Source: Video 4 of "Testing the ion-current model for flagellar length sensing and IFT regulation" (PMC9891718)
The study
The authors measure and manipulate calcium inside the flagella of the biflagellate green alga Chlamydomonas reinhardtii, and measure intraflagellar transport, to test a model in which calcium entry tells the cell how long its flagella are.

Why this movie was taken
It is one of a set of calcium recordings comparing untreated, EGTA-treated, calcium-channel mutant and calcium-supplemented cells. Here 1 mM CaCl2 was added to the medium. The cell is a pf2 mutant expressing DRC4-GCaMP, a calcium sensor (brighter when free calcium rises) anchored to the axoneme along the whole length of the flagella. Live cells were imaged by TIRF microscopy during flagellar regrowth after pH shock, on a poly-lysine-coated coverslip under agarose, which limits gliding. Single grayscale panel, one channel, no printed clock. Taken at 20 frames per second and played in real time; the file repeats frames. Scale bar 5 µm.

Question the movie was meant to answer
With extra calcium outside the cell, does the flagellar calcium signal change over time, and if so how often, how strongly, where along each flagellum, and alike or differently in the two flagella?

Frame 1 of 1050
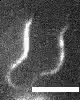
A Chlamydomonas cell, its body a hazy glow at the bottom edge, extends its two flagella along the coverslip. Each flagellum is a membrane-wrapped microtubule axoneme that grows at its tip from tubulin, much of it carried out by intraflagellar transport (IFT) trains. In the ion-current model, a longer flagellum has more calcium channels and so admits more calcium, which would restrain IFT entry and tell the cell how long its flagella are. Extra external calcium steepens the inward gradient, so this recording asks whether entry is steady or comes in bursts, and whether the two flagella act together.

Both flagella trace to about 8 µm, shorter than the usual 10–12 µm, as expected during regrowth. DRC4-GCaMP already differs between them: one flagellum is near saturation through its middle and distal shaft, whereas its sister is dimmer and patchy, with a local bright spot in its distal half. Because their lengths are similar, length alone does not explain the difference. The brighter flagellum is probably caught during a calcium elevation, but unequal sensor content or contact with the coverslip could contribute. Both dim toward the cell body, where the shaft may simply rise out of the TIRF field, so only changes over time can separate these possibilities.

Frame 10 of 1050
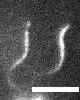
The two flagella change their calcium in opposite directions within about 0.4 s. In the flagellum that began near saturation, DRC4-GCaMP fades along the whole visible shaft, lingering longest in its middle. Its sister first stays dim and patchy, then brightens in its distal third and about 0.1 s later through its mid-shaft, while its base remains faint. This supports the earlier reading of a calcium elevation: unequal sensor content cannot reverse this quickly, and a shared focus or illumination change would not push the two in opposite directions. Small changes in coverslip contact could still contribute near the tips.

The distal-first rise suggests that channels there opened before calcium spread toward the base. In other work on Chlamydomonas, the voltage-gated channel CAV2 is localized to the flagellar tip [PMC11621555], making it a plausible route. It is probably not the only one, because in the channel-mutant (ppr2) recording of this set one flagellum still fires large pulses. The fading flagellum is probably clearing calcium by pumping, buffering and diffusion into the cell body, with the sensor's own unbinding setting part of the pace. One such alternation shows the flagella can fire separately, not that they take turns.

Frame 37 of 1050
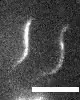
Each flagellum is now going through repeated calcium pulses. In the flagellum that was rising, the elevation spreads to the proximal shaft within about 0.1 s and to near the cell body about 0.1 s later, then holds DRC4-GCaMP near saturation for about 0.8 s. It then clears from the tip first, with the proximal bend holding longest. The other flagellum falls to its minimum meanwhile, then fires again about 1.8 s after its first bright state. This pulse starts in the proximal bend and mid-shaft while the distal third is still dim, and runs outward to fill the distal half about 0.2 s later; its base stays dark.

So the first pulse ran from the distal shaft toward the base and the second ran outward. Calcium entry can therefore begin at different places, and distal channels are not the only starting point. The spread is probably faster than buffered diffusion alone, so channels along the shaft may open in turn. In the flagellum that just peaked, the faint base was partly low calcium, not only lift-off from the coverslip as first suggested.

One distal spot stays bright as the rest fades, where a bright patch sat before; it may mark dense sensor, closer contact or local entry. The flagella have exchanged states twice, still too few to show coupling.

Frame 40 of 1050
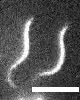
Both flagella are now in a calcium elevation at once, within roughly 0.15 s. In the flagellum already bright distally, the high-calcium zone runs toward the cell body and lights a curved proximal segment that had been almost invisible. Its sister fires again: DRC4-GCaMP brightens first through the mid-shaft while the distal third is still dim, then nears saturation along most of the shaft, leaving only its extreme tip and base faint.

The overlap rules out strict alternation. The onsets are staggered by about 0.4 s, so the flagella probably have separate thresholds or recovery times, though a depolarization through their shared plasma membrane could have helped recruit the second. A focus or illumination change is unlikely, because the cell-body glow does not brighten.

The sister's mid-shaft start, after its earlier distal start, shows that one flagellum can begin its pulses in different places. Near-simultaneous filling favours channels opening along the shaft over diffusion alone. The newly lit base also shows that low calcium, more than lift-off, had hidden it.

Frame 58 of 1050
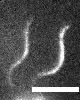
The flagella end their shared calcium elevation separately. The one that filled back into its curved base holds DRC4-GCaMP near saturation for about another 0.5 s, then clears over roughly 0.3 s. Its tip and base fade first and its mid-shaft last, although display saturation may hide the start of the decline mid-shaft. Calcium entry has probably stopped there while pumps, buffers and diffusion remove the ion; the sensor's slow unbinding may make clearance look slower than it is.

Its sister stays high along the shaft throughout these 0.9 s, about as long as its previous plateau, and outlasts its partner. Its elevation also creeps outward, brightening the tip and, for about 0.7 s, the faint base, a short spread that diffusion from the shaft could explain. By the end, its proximal end is dimming again. If a shared depolarization helped start this overlap, it did not impose a common ending; local channel closure or calcium removal probably sets each duration.

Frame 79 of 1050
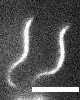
Both flagella turn from calcium clearance to a new elevation within about 0.1 s of each other. One first finishes clearing, until DRC4-GCaMP barely outlines it. Its sister loses signal at its base and thins along the shaft, but never reaches baseline. Both then brighten together. The nearly emptied flagellum goes from minimum to near saturation in roughly 0.4 s: its distal half rises first, its proximal shaft about 0.2 s later, and its extreme tip and curved base fill last. The sister, starting higher, refills sooner.

This matched onset is better evidence for a shared trigger than the earlier staggered overlap. Depolarization spreading through the continuous plasma membrane is a plausible one, though coincidence remains possible. The cell-body glow does not brighten with them, which argues against a focus change.

The flagellum that refilled completely has now peaked three times, about 2 s apart, hinting at a rhythm. Its sister's incomplete decline suggests that channels can reopen before calcium is cleared, though slow sensor unbinding could also keep its signal up.

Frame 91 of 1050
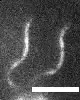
Both flagella now end their shared calcium elevation and begin clearing, close together but not in step. DRC4-GCaMP stays near saturation along both shafts for about the first 0.3 s. The flagellum that refilled sooner then fades first, losing its distal third and its faint base while its mid-shaft and proximal bend hold longer. The other begins visibly dimming roughly 0.1 s later, and its mid-shaft remains brightest. The cell-body glow persists, which argues against lost focus.

The nearly matched decline softens the earlier case for fully independent endings: a shared trigger may set similar start times, after which local channel closure and calcium removal give each flagellum its own lag. Early distal clearing is hard to explain by drainage into the cell body alone, so channels there may close sooner or pumps extrude calcium locally, although less sensor near the tip could exaggerate it. In the earlier-fading flagellum, a familiar distal spot dims, then stands out again; this may be local re-entry or a fixed sensor-rich patch.

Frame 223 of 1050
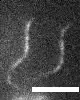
Both flagella keep pulsing over the next 6.6 s, switching between separate and shared calcium elevations. First, the flagellum that had faded earlier refires along its whole shaft while the hooked one is empty; the hooked one refires about 0.6 s later. After a brief shared fall, both rise at the same moment, clear almost fully, and rise together again about 2 s after the previous joint rise. The hooked flagellum dips for a moment and refills during this last elevation, while its sister stays high throughout, and both then fall together to intermediate or low signal. Nearly simultaneous rises make chance less likely here, but unequal dips and clearance show the coupling is loose, probably a common membrane depolarization acting on channels that recover locally.

In most of these pulses the base fills about 0.3–0.5 s after the distal shaft, as if the elevation travels toward the cell body; in the hooked flagellum's last refill the two rise nearly together. During one fall the sister's distal shaft brightens again briefly before the whole flagellum fires, a partial pulse that fails to spread.

Growth over seconds is negligible, so these swings cannot report changing length. Any length signal would need averaging over many pulses; at the usual anterograde IFT speed of about 2.2 µm/s [PMC7652414], one train's trip of about 4 s would span roughly two.

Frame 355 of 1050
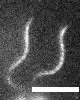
The flagella stay nearly in step for about five calcium pulses over these 6.6 s. After emptying together for about 0.7 s, they rise at intervals of about 1–2 s, with onsets mostly within 0.3 s of each other; the hooked flagellum leads at some rises and its sister at others. That repeated matching is the best sign so far of a shared trigger, perhaps a depolarization reaching whichever channels have recovered. Two similar rhythms passing through the same phase could look the same for a while.

DRC4-GCaMP does not follow the same course in both. The hooked flagellum's first pulse is weak and patchy while its sister's is strong. Later, after a full pulse, the hooked one never clears for nearly 2 s and keeps a patchy distal signal, while its sister falls low between separate pulses. Local channel recovery and calcium removal probably set these differences.

Calcium near the cell body does not simply follow the shaft. The hook is faint or dark through most of these shaft elevations, and lights clearly only in the last, about 0.5 s after the shaft. Some pulses may stop short of the base, or basal calcium may lag; bending out of the TIRF field is also possible, so the earlier preference for low calcium over lift-off was too firm.

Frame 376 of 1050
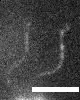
Both flagella finish a shared calcium elevation and clear it within about 1 s, slightly out of step. The flagellum with the proximal hook starts to lose DRC4-GCaMP signal distally after roughly 0.3 s and falls to near baseline. Its sister stays high about 0.2 s longer, then declines over about 0.6 s and keeps a modest signal. Persistent cell-body glow again argues against lost focus. A shared depolarization ending could align the declines, with local channel closure and calcium removal setting the small lag and the unequal depth.

The hook is still filling toward the cell body while the shaft is on its plateau, is brightest just before the distal shaft begins to fade, then dims with it. This favours basal calcium lagging the shaft, probably through diffusion or later entry, over the pulse stopping short; bending into the TIRF field is still not excluded.

As the sister clears, a mid-shaft spot stands out where a bright patch has sat in its earlier low states too. That persistence favours dense sensor or close coverslip contact over fresh local entry.

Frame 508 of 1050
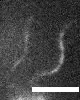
The flagella drift partly out of step over these 6.6 s. The hooked flagellum fires first and its sister follows about 0.5 s later; the hooked one clears and fires a second time while its sister is still in one long elevation. Next comes a shared elevation that lasts about 1.5 s in the hooked flagellum and nearly 2 s in its sister. It ends in both within about 0.1 s, although it did not begin together. The hooked flagellum then fires alone, and its sister follows as it fades, so by the end the hooked one is low while the sister is only starting to clear.

A common ending after staggered starts could mean that a shared membrane signal sustains entry and then stops, but one case could be coincidence. The separate pulses on either side again point to local channel recovery and calcium removal.

During the long elevation the hooked flagellum's distal half rises first and its proximal shaft fills later, yet the hook stays dark. Some elevations therefore probably do not reach the base at a level DRC4-GCaMP can show, although lift-off from the coverslip remains possible.

The sister's mid-shaft spot is no longer prominent when that flagellum is next low. Having marked the same place in several earlier troughs, it was probably a sensor-rich or closely attached stretch whose contact or sensor brightness has changed.

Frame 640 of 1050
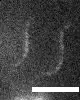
The flagella stay only loosely coupled over these 6.6 s. Each fires two strong calcium pulses or more, but onsets differ. The hooked flagellum starts distally and its sister joins about 0.7 s later; the hooked one then empties while its sister declines only partly. Both rise again together, the hooked one in two steps separated by a short fall, its sister as one long elevation. After both clear, the sister fires a separate pulse of about 1 s along its whole length while the hooked flagellum gives only a weak, patchy distal rise, and both end low or modest. A common depolarization could start the shared rises, with local channel closure and calcium removal setting how strongly and how long each responds.

Basal calcium lags the shaft. The hook lights about 0.9 s after the distal shaft in one pulse and about 0.3 s after it in another. In the sister, the base follows by about 0.2 s in two pulses, and in the long elevation by about 0.8 s, after the signal has run from the distal shaft through the middle. Base-ward diffusion or successive channel opening explains both, and makes the hook's earlier mismatch with the shaft less puzzling, though bending into the TIRF field remains possible.

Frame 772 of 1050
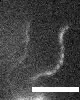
The flagella start these 6.6 s with one shared calcium elevation, then separate. In the first, both are bright along the whole shaft within about 0.3 s of each other, and both bases light. The hooked flagellum next fires a short pulse in its hook, proximal shaft and mid-shaft while its tip stays dark. Its sister follows: its distal shaft brightens about 0.3 s later and the signal reaches the base about 0.5 s after that, by which time the hooked one has cleared. Later the hooked flagellum fires strongly while its sister is only moderate, and just as the hooked one empties, the sister brightens from tip to base. Overall the two no longer match, so a shared trigger, plausibly membrane depolarization, cannot be driving every pulse.

The hooked flagellum's second pulse also breaks the usual order, since its base lights with or before the rest. Entry near the base is probable there, because calcium arriving from a distal source would have lit the dark tip first. Its sister's next pulse, distal first with the base last, shows the opposite course within a second.

Between pulses, one distal patch in the hooked flagellum outlasts the shaft in both long troughs. That repetition favours dense sensor or close contact over slow clearance after one pulse.

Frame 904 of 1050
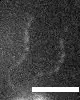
The flagella keep firing over these 6.6 s, mostly apart. The hooked flagellum fires while its sister nearly empties. The sister then refires, distal shaft first and base about 0.3 s later, and the hooked one joins about 0.6 s after it. After both clear, the hooked flagellum fires again, strongly enough to light its hook, while its sister brightens only in its distal and middle shaft. Both then fall for about 1 s and finish with a weaker rise together.

DRC4-GCaMP is dimmer than at the start in every state: peaks and troughs have each fallen to about half in both flagella. A loss affecting high and low signal alike, more slowly than any pulse, points to fewer working sensors, probably through bleaching, or to slightly poorer contact; weaker calcium entry could add to it. The last rise is also weak relative to its neighbours, which could mean that fewer channels had recovered.

That weak rise begins in the sister's bend and middle, spreads outward and to the base, and is strongest there as the distal shaft fades. In the hooked flagellum it begins distally and reaches the proximal shaft about 0.6 s later. The two flagella can therefore start at different sites almost at once.

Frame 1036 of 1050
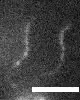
The flagella fire unequal pulses, then empty and refill together. The hooked flagellum starts with a faint rise in its proximal bend, then fires along its whole shaft in two steps lasting about 1.6 s in all. Its sister brightens only distally at first, clears, and fires from its tip down to its base as the hooked one is ending. Both are nearly empty for about 0.7 s, then rise at the same moment to moderate signal. A second modest rise follows about 1 s later, mainly in the distal and middle shafts, before both slip again. The matched emptying and refilling fit a common membrane signal, with local channel recovery probably setting pulse size.

The hooked flagellum's long pulse is as large as its early ones once the steady dimming of DRC4-GCaMP is allowed for, so its capacity for calcium entry is probably intact even though the sensor signal has weakened. Sensor loss and incomplete channel recovery may both shape the smaller pulses around it.

In the long pulse the hook lights about 0.7–0.8 s after the shaft, when the second step begins, and the sister's base follows its tip by about 0.3 s. Both fit base-ward spread or later local entry. By the end, two spots persist in the hooked flagellum's proximal bend while its sister's base fades, showing uneven local clearance or changing contact.

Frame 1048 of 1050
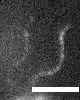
The flagella part again in the last 0.6 s: the sister fires a moderate calcium pulse while the hooked one clears. In the sister, DRC4-GCaMP rises first at the tip and distal shaft, fills the proximal bend within about 0.2 s, and reaches the base by about 0.3 s. That order fits a distal start; the speed suggests that channels along the shaft open in turn, because buffered diffusion alone would probably be slower. Its signal then holds and only starts to soften.

The hooked flagellum gains little along its shaft, but its hook fills over about 0.3 s, then goes dark as the shaft falls to faint, broken signal. Basal lag fits, though bending into the TIRF field remains possible. Its two bright spots do not persist as a fixed pair, which argues against dense fixed sensor.

With calcium added, both flagella pulsed repeatedly to the end, about once every 2 s on average but irregularly, with uneven strength, reach and synchrony. This fits loose coupling with local recovery. In the EGTA recording of this set neither flagellum pulses, so the pulses probably need external calcium; one cell per condition cannot show what the extra calcium added.

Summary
Two regrowing flagella, each about 8 µm long, repeatedly admit and clear calcium over about 52 s. Entry probably occurs through membrane channels opening along the shaft; the signal then falls through channel closure, pumping, buffering and diffusion. DRC4-GCaMP reports this along the axoneme, limited by its own unbinding speed. At the start, the hooked flagellum is near saturation and its sister dim; their states reverse within about 0.5 s. Both are high together by 2 s (frame 40), and by 2.9 s (frame 58) the hooked one is clearing while its sister stays high. They are most nearly in step between about 7 and 20 s, rising together several times within 0.3 s. After that they share some rises and falls but often fire apart, clearly so from about 34 to 39 s. Pulses continue to the end, while high and low signal alike fade to less than half. At 52.4 s (frame 1048), the sister is moderately bright while the hooked flagellum is nearly dark. Coupling is therefore loose: perhaps a shared depolarization, with local channel recovery.

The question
The movie answers most of this for one cell. The signal changes strongly: each flagellum makes about 26–27 pulses in 52 s, about one every 2 s, with gaps from under 1 s to nearly 5 s. Most last about 1 to 2 s. Strength can be compared only relatively, because early peaks saturate the display, the sensor signal declines and there is no calibration. Elevations usually span most of the shaft, more often starting distally, but some begin mid-shaft or near the base; many fail to light the hook. The flagella are alike only in part: both are high for about 43% of the time, neither for 18%, and only one for the rest. Their signals match slightly better in real time than when one is shifted against the other. In the companion recordings, the EGTA-treated flagella do not pulse, and in the untreated and channel-mutant cells one flagellum pulses far more strongly or often than the other. Pulses thus probably need external calcium, but one cell per condition cannot show what added calcium contributed, nor whether calcium reports length.

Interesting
First, the flagella slip in and out of step. This could mean a shared membrane depolarization with local channel recovery. The loose synchrony is fairly certain, the mechanism is not: similar independent rhythms could coincide for a while. In other work each flagellum can produce calcium elevations independently [PMC3555763]. Cross-correlating traces from many cells, with voltage recording, would test it. CAV2 is unlikely to be the only route, since a flagellum of the channel mutant still fires large pulses.

Second, basal calcium usually rises about 0.1–0.8 s after the distal shaft, although one pulse around frame 691 begins at the hook and leaves the tip dark. Base-ward spread or later local entry could explain the lag, and a second entry site the exception. Confidence is moderate, because bending in the TIRF field may mimic it. Kymographs corrected with a calcium-insensitive axonemal marker would separate these.

Third, peaks and troughs both dim to less than half over the recording. Bleaching of the sensor is the likeliest cause, with weaker entry or changed contact possible. The EGTA-treated flagella stay nearly steady over the same time, so bleaching may mainly affect calcium-bound sensor, if the illumination was alike. Confidence is low; a ratiometric sensor, or recordings at lower light, would test it.

